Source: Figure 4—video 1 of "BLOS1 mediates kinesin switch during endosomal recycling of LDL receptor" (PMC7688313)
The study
The authors work with mouse liver cells and the human liver cell line Hep G2, and test what the protein BLOS1 and several kinesin motors do in the recycling of the LDL receptor through recycling endosomes.

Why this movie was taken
It is part of the tests of the kinesin-3 motor KIF13A. A live Hep G2 cell expresses KIF13A-R, a rigor point mutant that lacks ATPase activity, so it binds microtubules but cannot walk along them. By the printed label, green is KIF13A-R-GFP and red is Rab11A-Scarlet, a recycling endosome marker; yellow is overlap. (The written caption swaps the two fluorescent tags; the figure legend agrees with the label.) Confocal imaging, one image per second for 120 s; clock in min:s. Left: whole cell, scale bar 10 µm. Right: magnified views of the dashed box, from top merge, green, red. At the end of the file the left clock reads 00:00 while the clock beside the magnified views reads 01:59, so the panels are not always in step.

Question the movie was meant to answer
How are recycling endosomes distributed and how do they move, relative to KIF13A-R, in a cell expressing this mutant?

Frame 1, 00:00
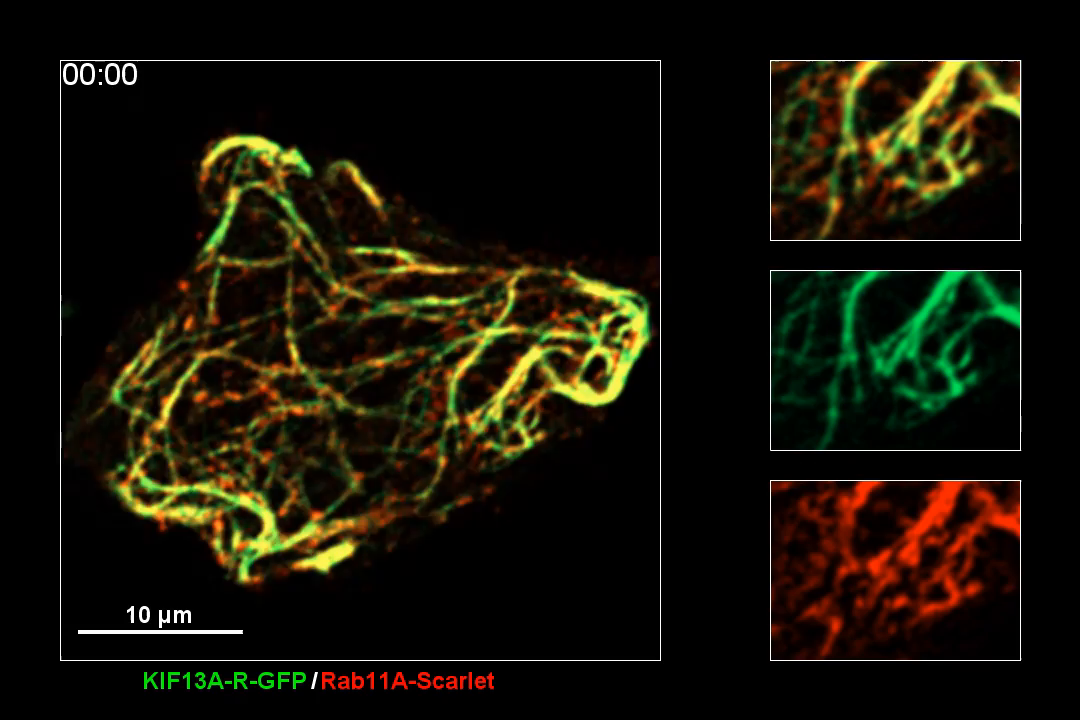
Recycling endosomes collect internalised receptors such as the LDL receptor and return them to the plasma membrane, and Rab11A marks their membranes. In other cells, KIF13A binds Rab11 and walks toward microtubule plus ends, usually near the cell periphery, pulling recycling membrane into tubules and carrying it outward. The rigor mutant KIF13A-R separates binding from walking: without ATP hydrolysis it stays clamped to the microtubule. If it can still hold Rab11A membrane, it should tether recycling endosomes along the tracks, and the coming two minutes test whether they still move.

At the start, KIF13A-R already decorates long, curved filaments, gathered into thick bundles that loop along the cell margin and into its protrusions. These are probably microtubules, but nothing here labels tubulin, and overexpressed active KIF13A marks long membrane tubules in other cells (PMC9081326). The bundling may partly be caused by the mutant, since a rigor kinesin-1 bundles microtubules when highly expressed (PMC9998657). Much of the Rab11A membrane follows the same lines, looking stretched along the thick bundles, which suggests that immobile motors are holding it there. The match is incomplete: short Rab11A pieces and puncta lie between the bundles, and thin KIF13A-R filaments carry very different amounts of Rab11A, which makes signal bleed-through an unlikely full explanation for the overlap. One frame shows where the endosomes are, but not whether they are immobile.

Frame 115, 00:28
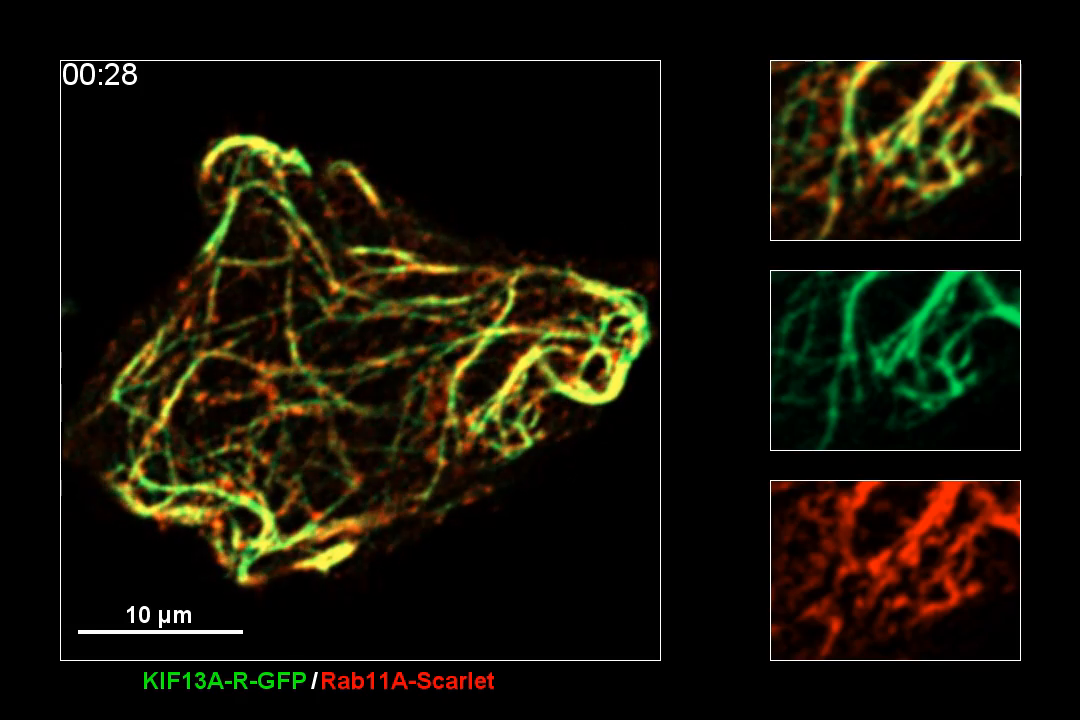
Most recycling membrane is held in place over these 28 seconds, and only a minority moves. Rab11A membrane lying on the thick KIF13A-R bundles stays put: the marginal loops, the protrusion arcs and the long inner tracks keep their shape and their Rab11A coating, and nearly nine in ten of the Rab11A spots along them are found within a quarter of a micrometre of their starting place. This fits rigor motors clamped to microtubules and holding membrane there, although steady overlap alone cannot exclude individual molecules or small vesicles exchanging within a continuous coat.

Between the bundles the hold is almost as good wherever thin KIF13A-R filaments run, so most puncta in the cell centre also keep their places. Away from any filament, and along the lower margin, only about half do. These few endosomes are probably not tethered by the mutant, and could be jiggling, moving on other motors or drifting through the focal plane; they show no net flow outward or inward. Some thin KIF13A-R filaments also shift slightly, probably because the microtubules themselves bend.

The magnified views look identical throughout, even for loose puncta, so they are apparently held still here and are not evidence of immobility.

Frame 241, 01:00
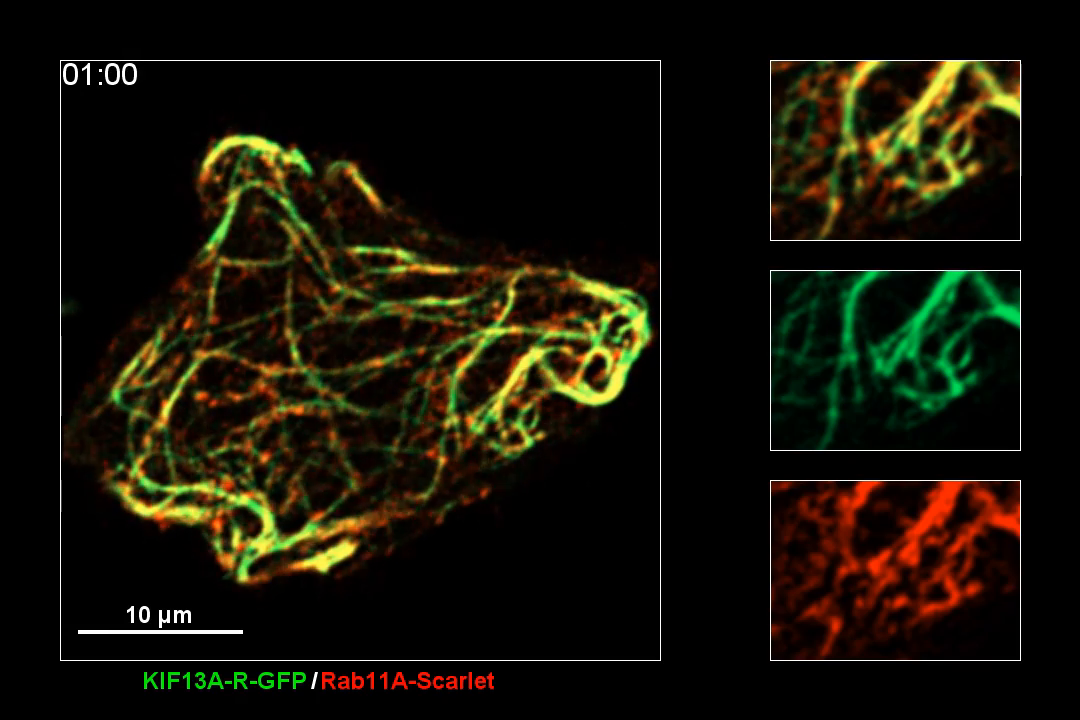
The tethered pool has now held for a full minute, which strengthens the case that KIF13A-R binds recycling membrane without transporting it. Rab11A still coats the same marginal loops, protrusion arcs and long inner tracks, and it neither drains from the cell centre nor builds up at the tips. Purified active KIF13A moves at about 1.5 micrometres per second (PMC9364601), so sustained walking could have carried endosomes across this cell. Rab11A-rich patches on the bundles and on the thin inner filaments mostly keep their positions, so wholesale sliding within the coat is unlikely, though local exchange remains possible.

A slower change is under way: the thick bundles have lost about 6% of their Rab11A since the start, while Rab11A between the filaments has risen by about 13%. Some membrane may be slipping off the tracks into the surrounding cytoplasm. KIF13A-R on the same bundles falls less, but a slight focal change could add to both shifts.

The few endosomes off the filaments keep changing: about half have moved or been replaced in this half-minute, with no consistent outward direction. Other motors, diffusion or focal drift could explain this, and brief runs could be missed. Thin filaments bend only slightly, so the microtubule scaffold itself is largely stable.

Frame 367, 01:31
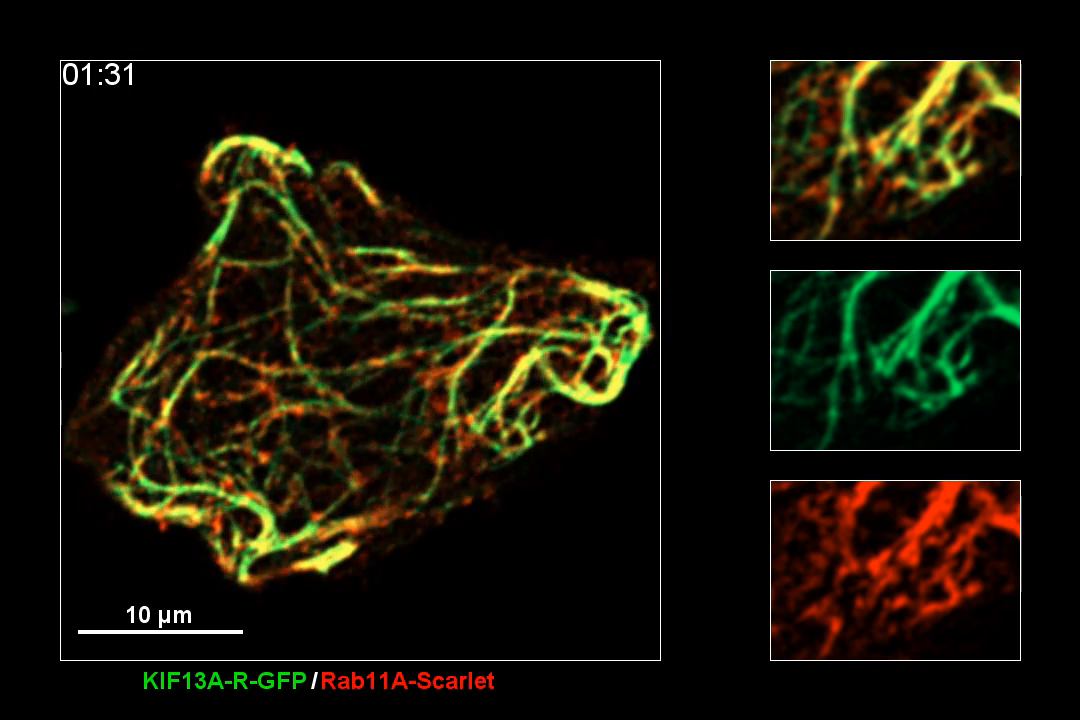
Most recycling membrane remains tethered after a minute and a half: Rab11A still coats the same KIF13A-R bundles around the margin and in the protrusions, with no drift toward either end. Sustained binding without transport therefore remains the simplest reading, though molecules or small vesicles may exchange within the coat unseen. The slow loss continues, with the thick bundles now about 8% poorer in Rab11A than at the start.

The interior behaves much like the bundles. About four in five Rab11A puncta and patches in the cell centre, many on thin KIF13A-R filaments or at their crossings, hold nearly the same positions through this interval. Rigor motors may anchor them even where filaments are thin, but docking to other structures could do the same.

A smaller set of endosomes remains mobile. Rab11A membrane beside the long track near the lobed protrusion and small puncta along the lower margin partly regroup or change spacing. These shifts are local, without a shared outward direction, so they could reflect short runs on other motors, diffusion or focal drift.

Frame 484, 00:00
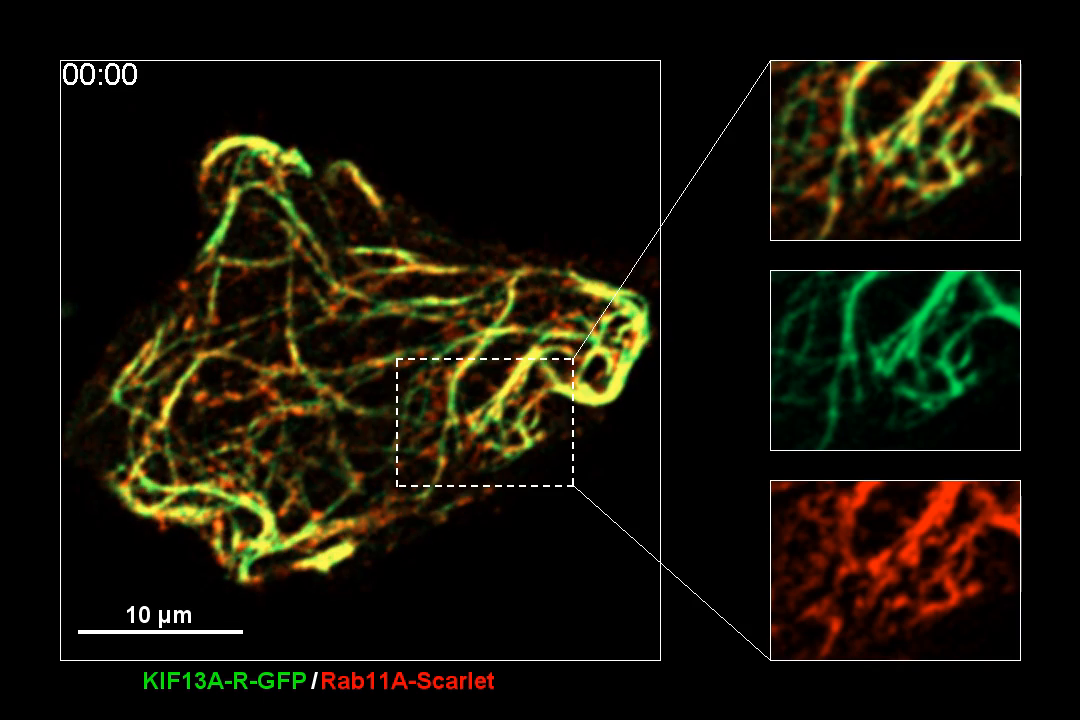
At the end of the whole-cell recording, 01:59, the Rab11A membrane on the thick KIF13A-R bundles has not been carried anywhere, as expected if the rigor motor binds recycling membrane but cannot walk. The whole-cell view then returns to 00:00, so the current frame is the starting state again, not the endosomes moving back. Set against it, the late cell keeps the same marginal loops, protrusion arcs and main inner tracks, and about three quarters of the Rab11A spots on them are still where they began.

The comparison qualifies the earlier "same coating": the bundles, including the rim of the lobed protrusion, have lost about 9% of their Rab11A but only about 4% of their KIF13A-R. The loss was gradual and began in the first half-minute. Rab11A between the filaments rose by about a fifth while the whole cell's Rab11A hardly changed, so uniform bleaching does not explain it. Membrane probably leaves the bundles slowly, though a small focal change, which would also spread KIF13A-R, may contribute.

Off the bundles, Rab11A membrane beside the long track and puncta along the lower margin partly change positions without net outward flow, while most central patches stay near their places. Some thin filaments near the long track have shifted, so the scaffold is stable mainly in its thick bundles.

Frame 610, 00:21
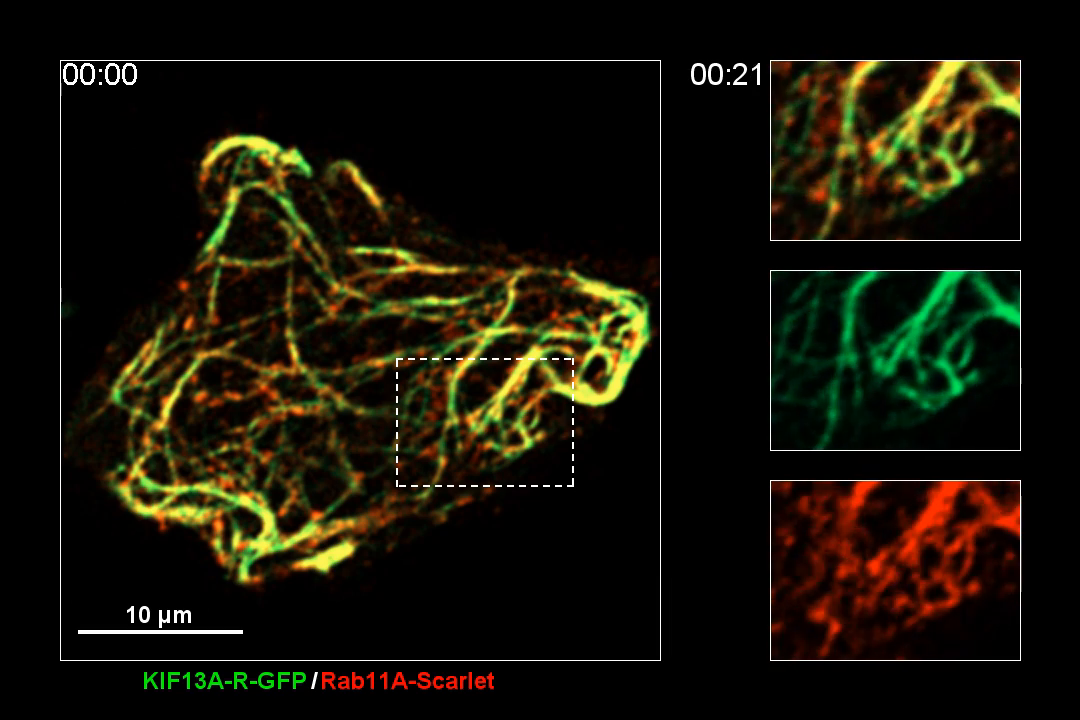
The recycling membrane shows the same stability at higher magnification: the magnified views now replay from 00:00 while the whole cell is held still, so this is a closer look at the first 21 seconds, not new time. KIF13A-R keeps the thick branched bundle and the hooked filaments near the margin almost fixed, and Rab11A membrane stays along the bundle without advancing, as expected for a clamped motor.

Between these tracks, Rab11A membrane forms a mesh of short, probably tubular pieces as well as puncta. Links in the mesh seem to open and close from one image to the next, but this is mostly noise: averaged over a few seconds, the same links and gaps remain. Around the hooked filaments the membrane makes two loops, each a little over a micrometre across, and both are already present at the start. A two-lobed patch beside the lower long track is also there from the beginning and stays put, which suggests anchoring. Thin KIF13A-R filaments to the far side of this track shift, so bending microtubules may carry some attached membrane without motor stepping.

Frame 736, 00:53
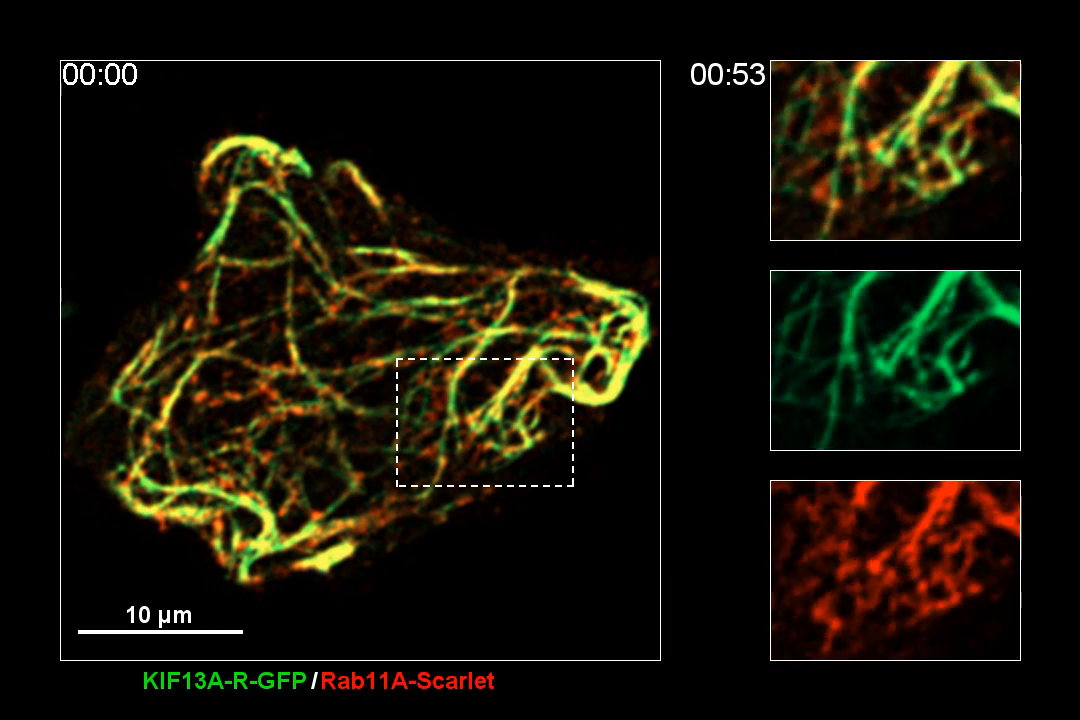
The rigor motor keeps its hold on this region's tracks, while the membrane attached to them changes a little more than the motor does. KIF13A-R on the thick branched bundle and hooked filaments changes little through 00:53, and Rab11A membrane still follows the bundle without advancing along it. Its coat thins slightly, mostly in the narrow strand between the shaft and the compact patch at the bundle's inner end. The middle of the upper long track loses about a quarter of its Rab11A while its KIF13A-R stays the same. Some membrane may detach or exchange while the motors stay clamped; a slight focal change is less likely where the motor signal is steady.

The loops around the hooked filaments persist throughout, and gaps in single images close when neighbouring seconds are averaged. A short inner spur of the triangular loop gains both Rab11A and KIF13A-R, so a motor-coated filament probably moved there with its membrane. The patch beside the lower long track changes shape slightly yet keeps its place, which supports local anchoring. Thin KIF13A-R filaments nearby still shift and cross differently, probably as microtubules bend.

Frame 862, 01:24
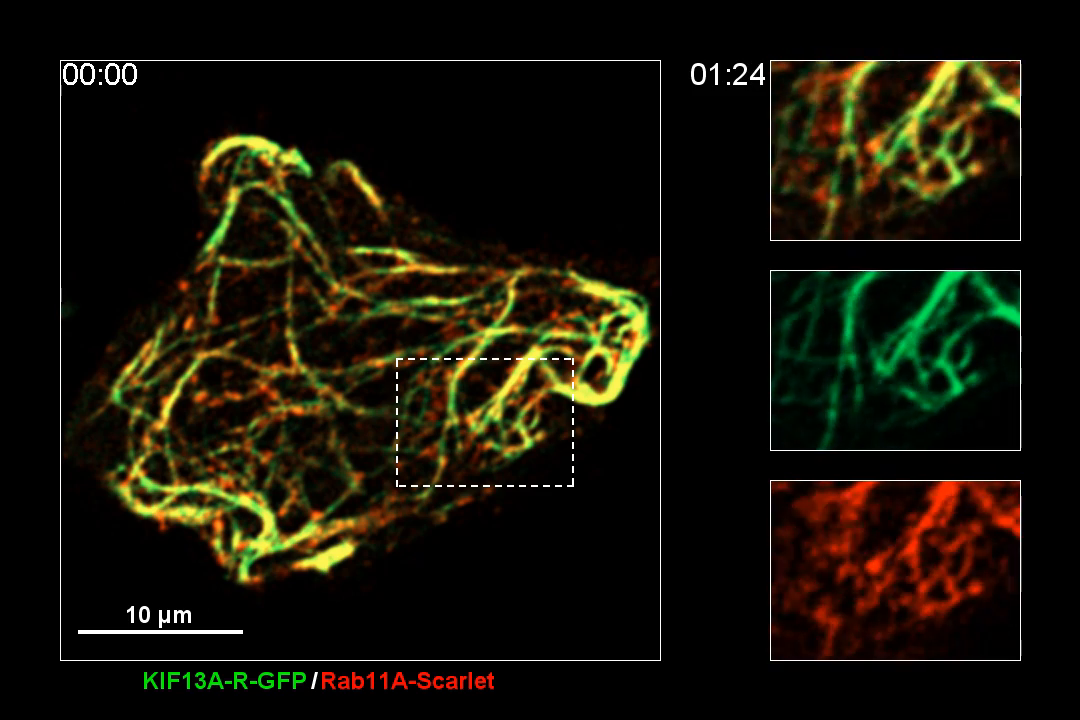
The rigor motor still holds its tracks while small amounts of recycling membrane redistribute over them, so clamped motors need not mean permanently captured endosomes. KIF13A-R keeps the thick branched bundle nearly fixed through 01:24, and Rab11A membrane stays along it without advancing. On the hooked filaments near the margin, which bend only slightly, Rab11A keeps tracing the same curves and micrometre-sized loops throughout the interval. This steadiness fits continuous tethering better than cycles of release and capture.

The patch beside the lower long track shrinks by about a fifth between 00:50 and 01:16, then stays visible as two lobes at 01:24, while KIF13A-R on that track remains. Part of its membrane may have left or shifted out of focus, but most of the patch is still anchored. Farther from the margin, the end of the upper long track nearest the bundle shaft keeps losing a little Rab11A, and membrane there forms hazier patches among shifting thin filaments. None of this forms a sustained outward stream.

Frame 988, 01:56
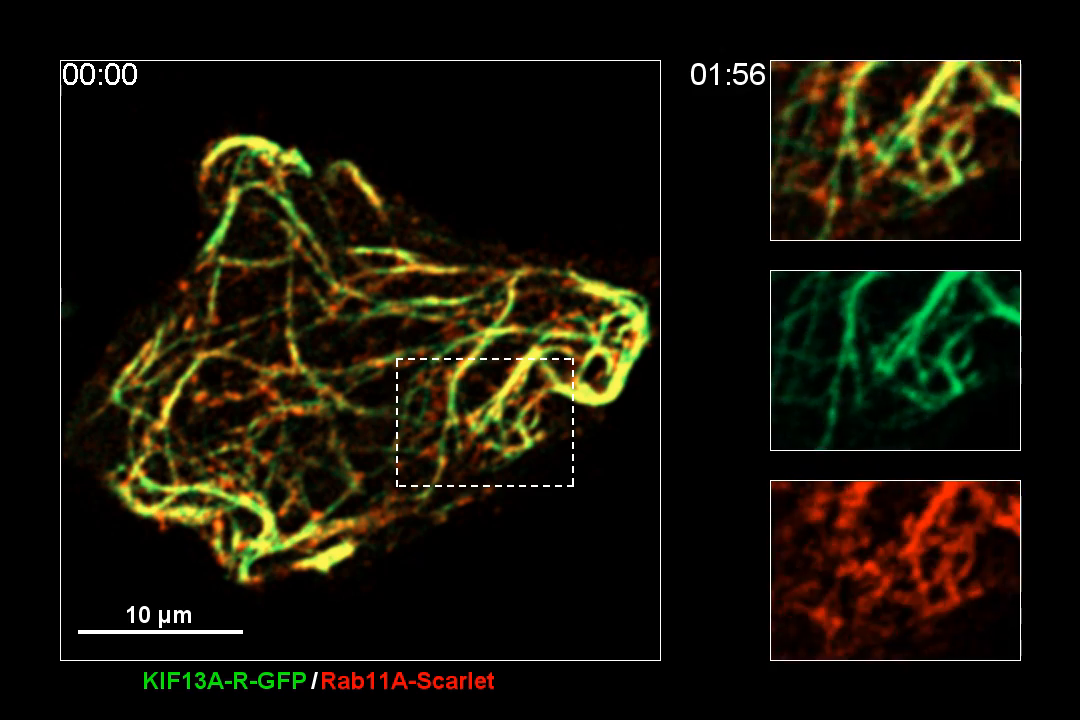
The rigor motor ends the two minutes still clamped to its tracks, while recycling membrane builds up beside them in two places. KIF13A-R on the thick bundle and hooked filaments barely changes through 01:56, and Rab11A membrane remains along the bundle's main shaft without advancing. From about 01:20 to 01:35 new Rab11A membrane appears against the side of the shaft, and it is brighter still by 01:56. KIF13A-R there rises much less, so membrane has probably been added or has curled off the bundle rather than a filament moving in.

Just beyond the bundle's inner end, Rab11A rises by almost half, mostly after 01:35, and by 01:56 forms a beaded chain of about one and a half micrometres. The compact patch at that end keeps most of its Rab11A and merges into the chain, so local remodelling or clustering is more likely than release. Around the hooked filaments, Rab11A keeps outlining the same loops, which supports stable tethering.

The patch beside the lower long track brightens around 01:40 and then returns to its earlier level without leaving its place. No sustained outward transport appears in this region, though blocked transport cannot be attributed to the mutant without a control.

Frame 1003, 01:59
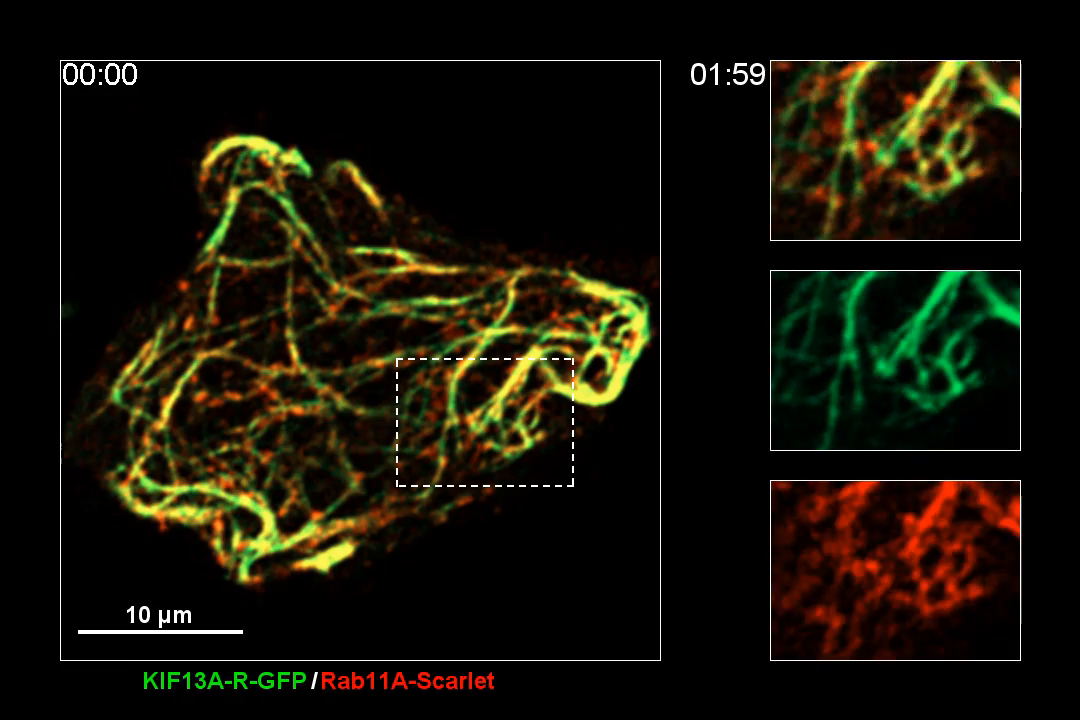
In the last three seconds the recycling membrane shows no change that stands out from image noise, around an unchanged set of motor-bound tracks. KIF13A-R on the thick bundle, hooked filaments and long track holds its pattern, and Rab11A membrane stays along the bundle's shaft without advancing. The small Rab11A loops at the hooked filaments are the same ones that have been there all along; part of their outline follows KIF13A-R, while other links bridge the gaps between tracks.

Elsewhere in the mesh, links seem to open and close from one image to the next, but pictures half a second apart already differ almost as much as pictures a second or two apart. The real remodelling is slower, over tens of seconds.

Overall, the movie supports rigor KIF13A holding much Rab11A membrane along microtubules, with a small locally mobile remainder and no sustained outward transport. Whether the mutant blocks recycling needs comparison with active KIF13A and a measure of LDL receptor return.

